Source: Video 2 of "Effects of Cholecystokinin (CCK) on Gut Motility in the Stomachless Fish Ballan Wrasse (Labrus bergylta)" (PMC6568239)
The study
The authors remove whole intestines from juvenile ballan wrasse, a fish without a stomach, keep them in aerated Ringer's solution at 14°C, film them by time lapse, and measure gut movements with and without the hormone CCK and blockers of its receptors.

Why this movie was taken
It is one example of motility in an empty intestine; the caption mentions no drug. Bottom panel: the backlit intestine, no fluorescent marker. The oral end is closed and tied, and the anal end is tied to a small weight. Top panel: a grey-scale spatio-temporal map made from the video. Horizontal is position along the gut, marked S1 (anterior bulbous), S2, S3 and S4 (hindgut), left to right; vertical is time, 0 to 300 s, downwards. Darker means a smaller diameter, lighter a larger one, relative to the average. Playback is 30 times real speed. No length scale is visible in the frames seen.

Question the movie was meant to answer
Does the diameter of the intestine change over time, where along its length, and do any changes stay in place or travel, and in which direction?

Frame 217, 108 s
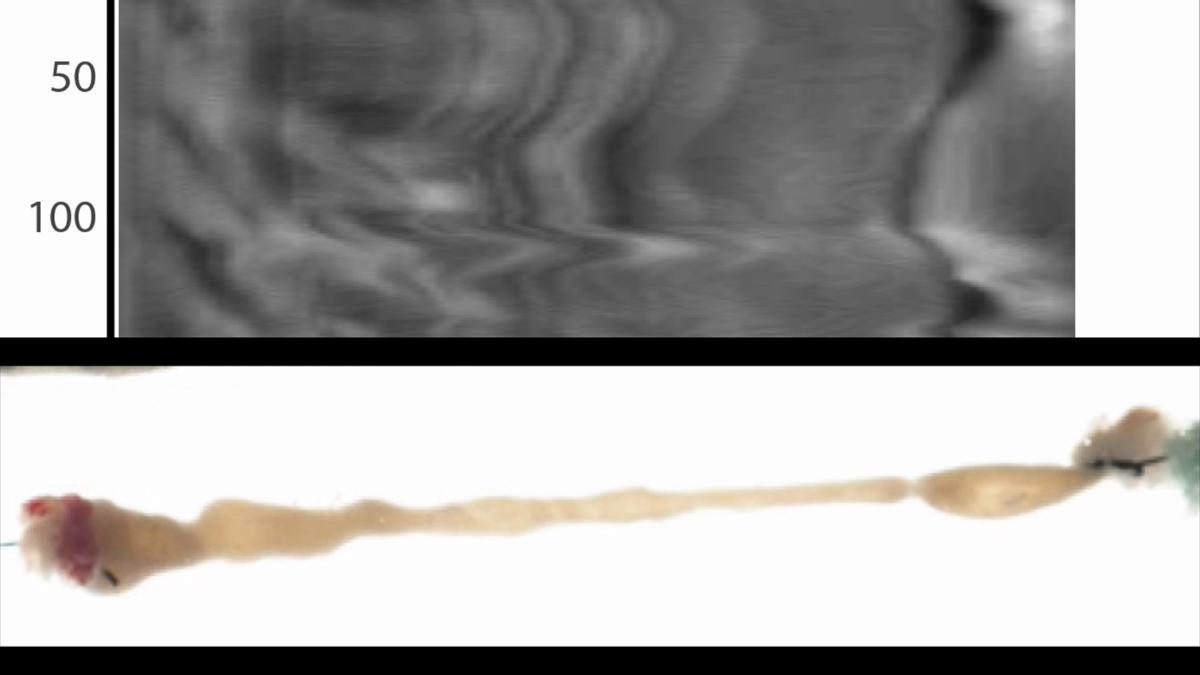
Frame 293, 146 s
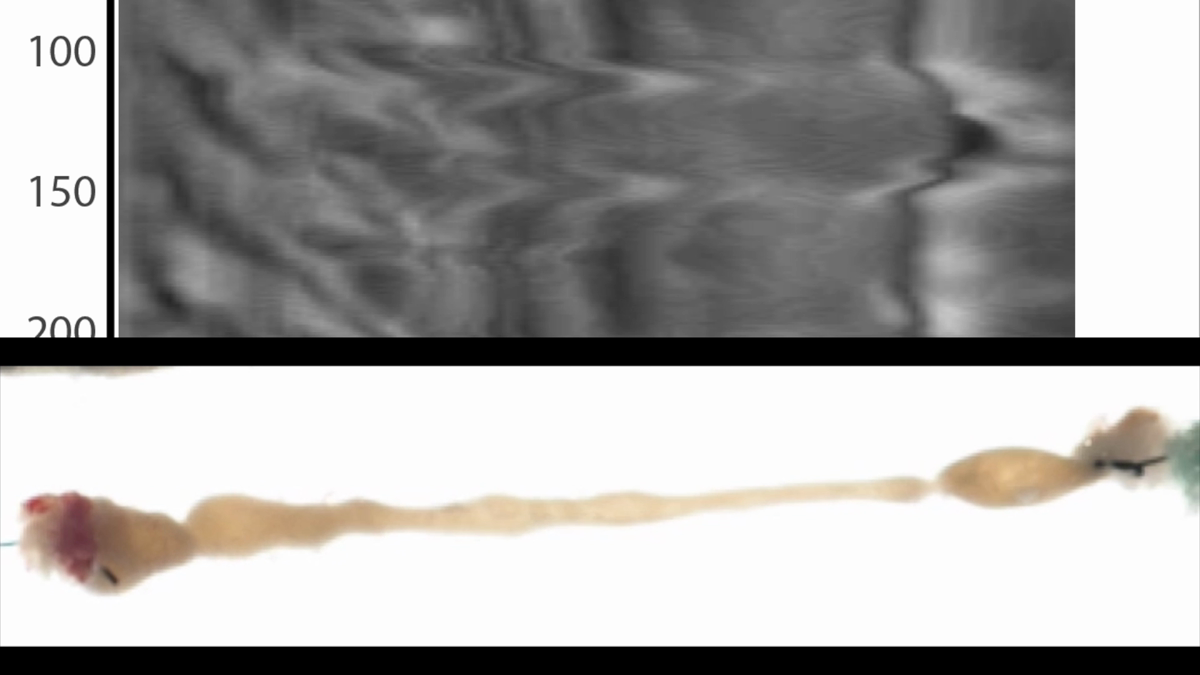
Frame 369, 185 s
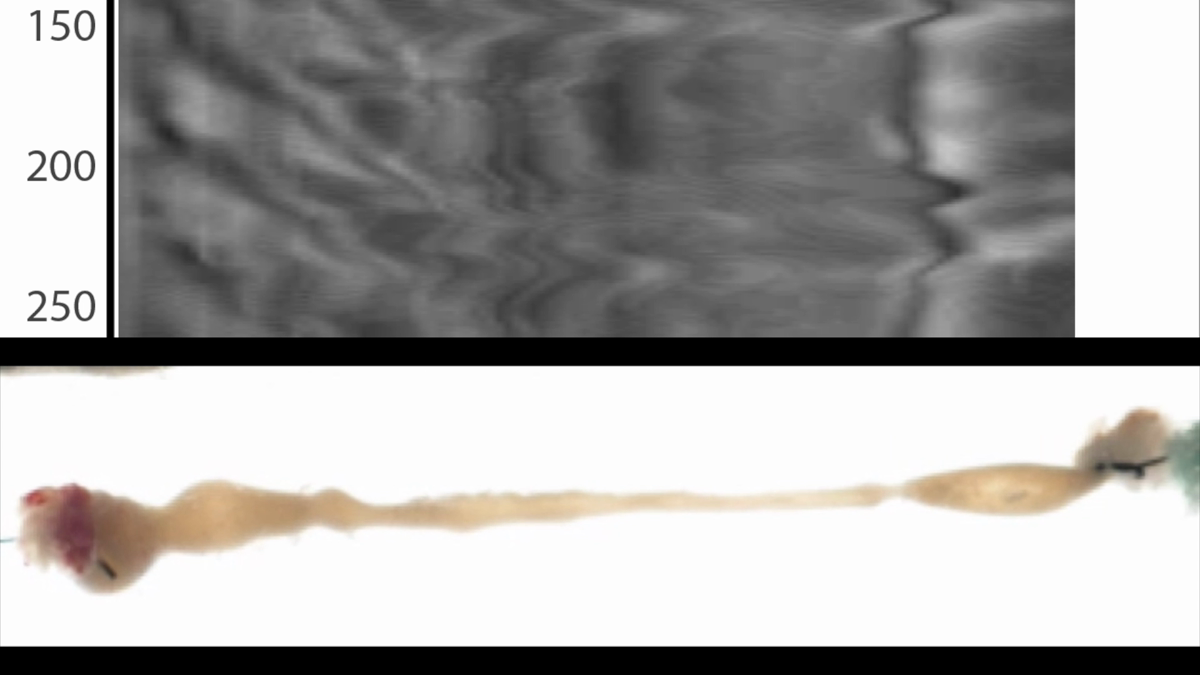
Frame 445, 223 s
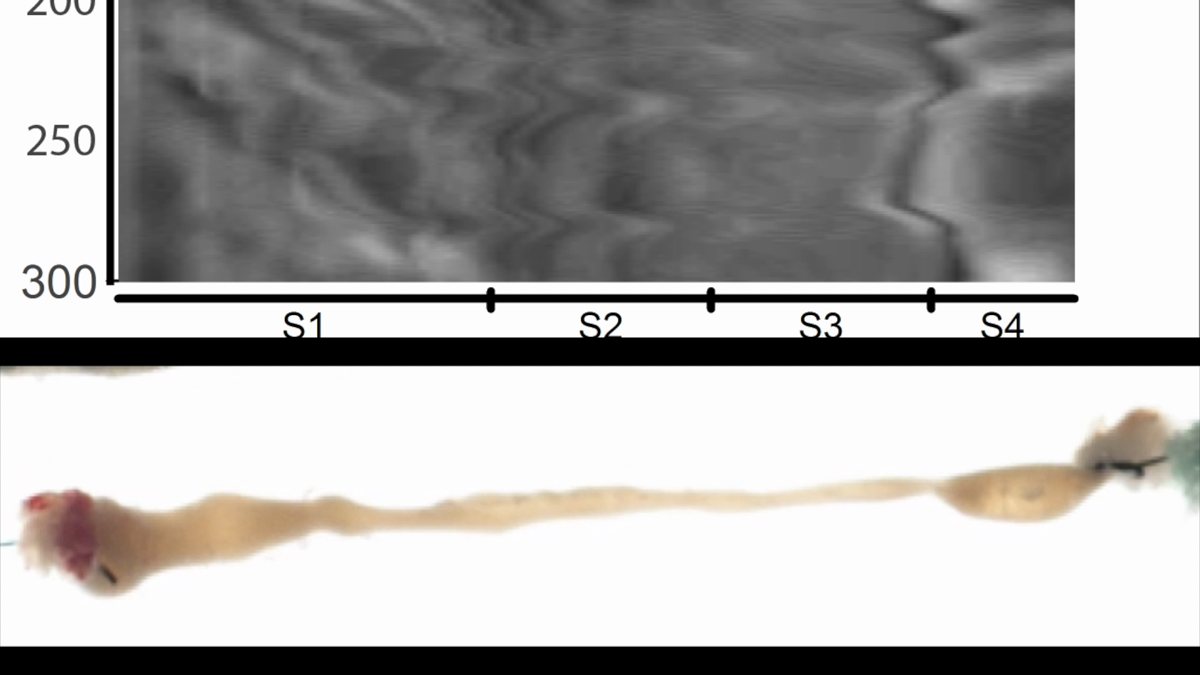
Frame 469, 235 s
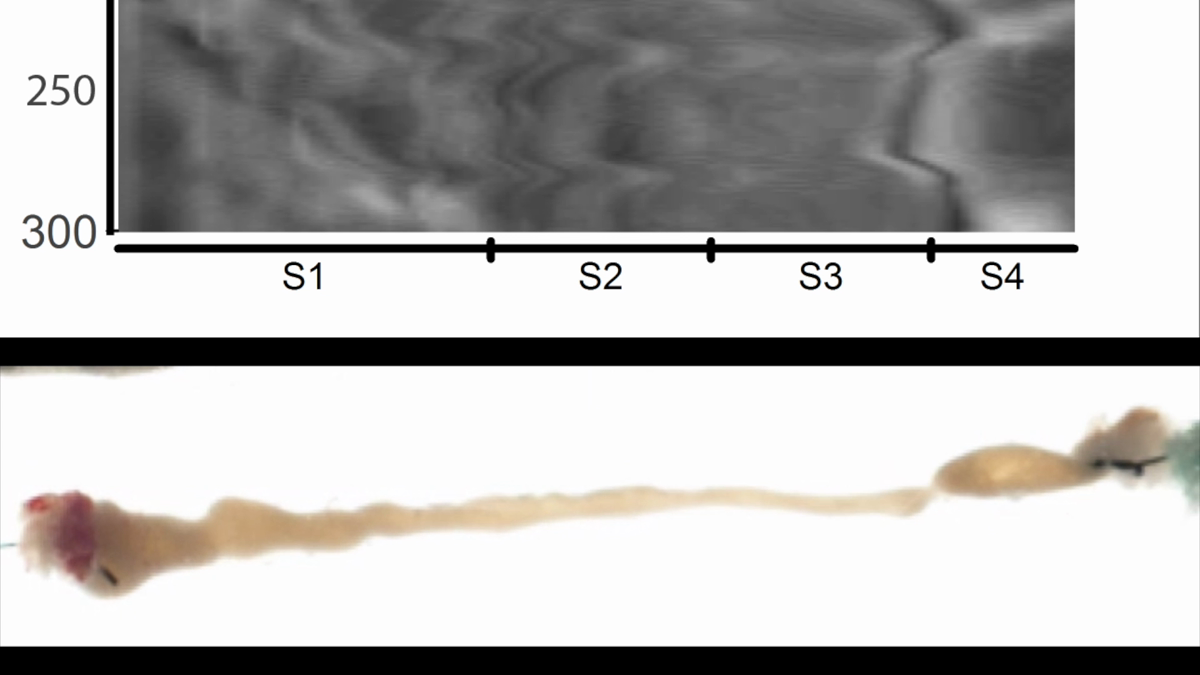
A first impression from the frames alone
The 40 s rhythm may be gut-wide: the pre-junction bulge and mid-gut gathering recur with the anterior waist. Seen: the bulge or gathered wall just oral to the junction appears near 103, 149, 192, 235 and 270 s. The map has light streaks at the junction edge at about the same times. The intervals are about 46, 43, 43 and 35 s. The anterior waist is tightest near 114, 150, 189, 231 and 267 s, so from the second event the two ends lie within about 4 s of each other. The S2 folds also surge analward near 105-111, 148 and 237 s. My summary read the two ends as separate programmes because it compared the anterior rhythm with hindgut shortening, which was the wrong posterior event. Inference: S2-S3 longitudinal muscle may share, or become entrained to, the anterior rhythm while the hindgut responds only sometimes. Entrainment could run through enteric nerves, coupled pacemaker cells or pressure in the fluid column. Against it: there are only five events, they are of mixed form, no clear bulge was noted between about 9 and 103 s, and the first is about 11 s early.

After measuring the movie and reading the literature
Far end of wrasse gut has 44-second rhythm
In one isolated wrasse gut, a bulge just before the hindgut came back about every 44 s and its last five of seven returns fell within 5 s of the squeeze at the front end, but this one 5-minute film cannot show whether the two ends are linked.

What is missing comes first: no movie has a cut, a tie at S1/S2 or a nerve blocker, and none replicates the in-phase timing. Coupling is therefore untested, and everything below concerns one gut.

The bulge is real and more regular than the first reader saw. From the raw silhouette it peaks at 11, 62, 106, 151, 192, 235 and 278 s, mean interval 44.5 s. The anterior waist tightens about every 40 s. Of seven bulges, the last five fall within 5 s of a waist minimum, one of them against a weak dip near 275 s that I read by eye. The first two, not counted by the reader, are 21 and 9 s early. Five cycles cannot separate locking from two clocks of similar rate. An interval simulation gives p=0.015 for any such run, chosen after the fact, and 0.067 for all seven; spectrum-matched surrogates give 0.098 at zero lag and 0.54 at free lag.

The 'gathering' is a different event. S3 shortens strongly at 110, 150 and 238 s, so with three of six waist minima; it shortens weakly off-beat at 202 and 218 s, and not at 193 s, when a bulge still forms. Hindgut length has a slower cycle near 88 s. A mid-gut that follows the 40 s beat as a whole is not supported. That the hindgut answers only sometimes is compatible with the film.

How might the ends share a period? In Video 5, contractions start in S1 every 36-38 s and run analward through S2 and S3, though the rhythm is weak close to the junction. In Video 2, after S3 shortening is removed, S3 carries analward movement at about 4 px/s, clear after 195 s; at 95-195 s the opposite direction is stronger, and without the removal the S3 pattern is nearly simultaneous. By eye only one of seven bulges has a wave running into it, and no wave was followed through folded S2. Travelling waves remain my first choice at 40%, but independent clocks (35%) and near-simultaneous mechanical or muscular coupling (20%) stay open. S2 and S3 do move together within seconds.

Video 3 is nearly still and Video 4 too short. The source paper maps this video in Fig 3E/H and counts length reductions; the passages read do not compare timing between ends. Fig 8C seems to show S1 waves more often than S2-S3 jerks. Coupling between gut regions is known in the chick hindgut and cloaca, where it was tested by cutting.

Verdict: a real 44 s bulge rhythm near the junction; a link to the front rhythm is possible and unproven.

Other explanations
A. Two independent oscillators of similar rate (about 35%). For: lag moves from -21 to +5 s; phase-surrogate tests are not significant (bulge from 95 s: zero-lag r -0.69, p=0.098; best-lag p=0.54); all seven events p=0.067. Against: renewal simulation p=0.009 for the last five and p=0.015 for any run of five, but the run was chosen after seeing the data and uses the hand-read 275 s dip.
B. Gut-wide near-simultaneous coupling by longitudinal tension, fluid pressure or shared muscle drive (about 20%). For: S2-S3 folds surge together over hundreds of px; the 3 strong S3 shortenings lie 2, 3 and 8 s from waist minima; raw S3 power is near-simultaneous. Both ends are held, so shortening in one part must stretch another. Against: 3 of 6 waist minima have no S3 minimum (32, 71, 193 s), others are off-beat (202, 218 s), and the 192 s bulge comes without S3 shortening.
C. Long-range enteric pacing from the front (about 3%): untested, no drug, cut or tie.
D. Artefact of camera, bath motion, duplicates or map scaling (about 2%): raw-pixel measurement and nearly fixed anal tie argue against it.

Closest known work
Nearest opened: PMC6568239 (source): same video mapped, slow propagating contractions and length reductions described. Left as new: the measured 44 s junction bulge and its lags to the waist, in one gut. PMC7877642 (opened in part): same species and preparation, contraction frequency and direction per segment under boluses; no phase relation between S1 and junction in the passages read. PMC8874353 (opened in part): chick embryo hindgut waves coincide with cloacal contractions, and the isolated cloaca stops; the same kind of inter-region coupling, tested by cutting, in another animal and region. Abstracts only, not opened: PMC7494877 and PMC7817771, PMC3618275.

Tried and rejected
Two-dimensional patch tracking stuck, replaced by profile matching. A narrowest-point neck finder jumped, replaced by dynamic-programming edge tracking. Waist correlations with S1, S2, S3, S4 length and S3 width: no phase-surrogate significance at best lag (all p at least 0.2). S2 position at zero lag gave p=0.038-0.042, uncorrected among 14 signal-by-window tests, and is not counted. Video 3 was the still control: detrended width SD 0.27-1.08 px against 2.8-4.8 px in Video 2. My first draft gave travelling waves 55%; the count of bulges visibly preceded by a wave (1 of 7) and the raw slant-stack lowered it.

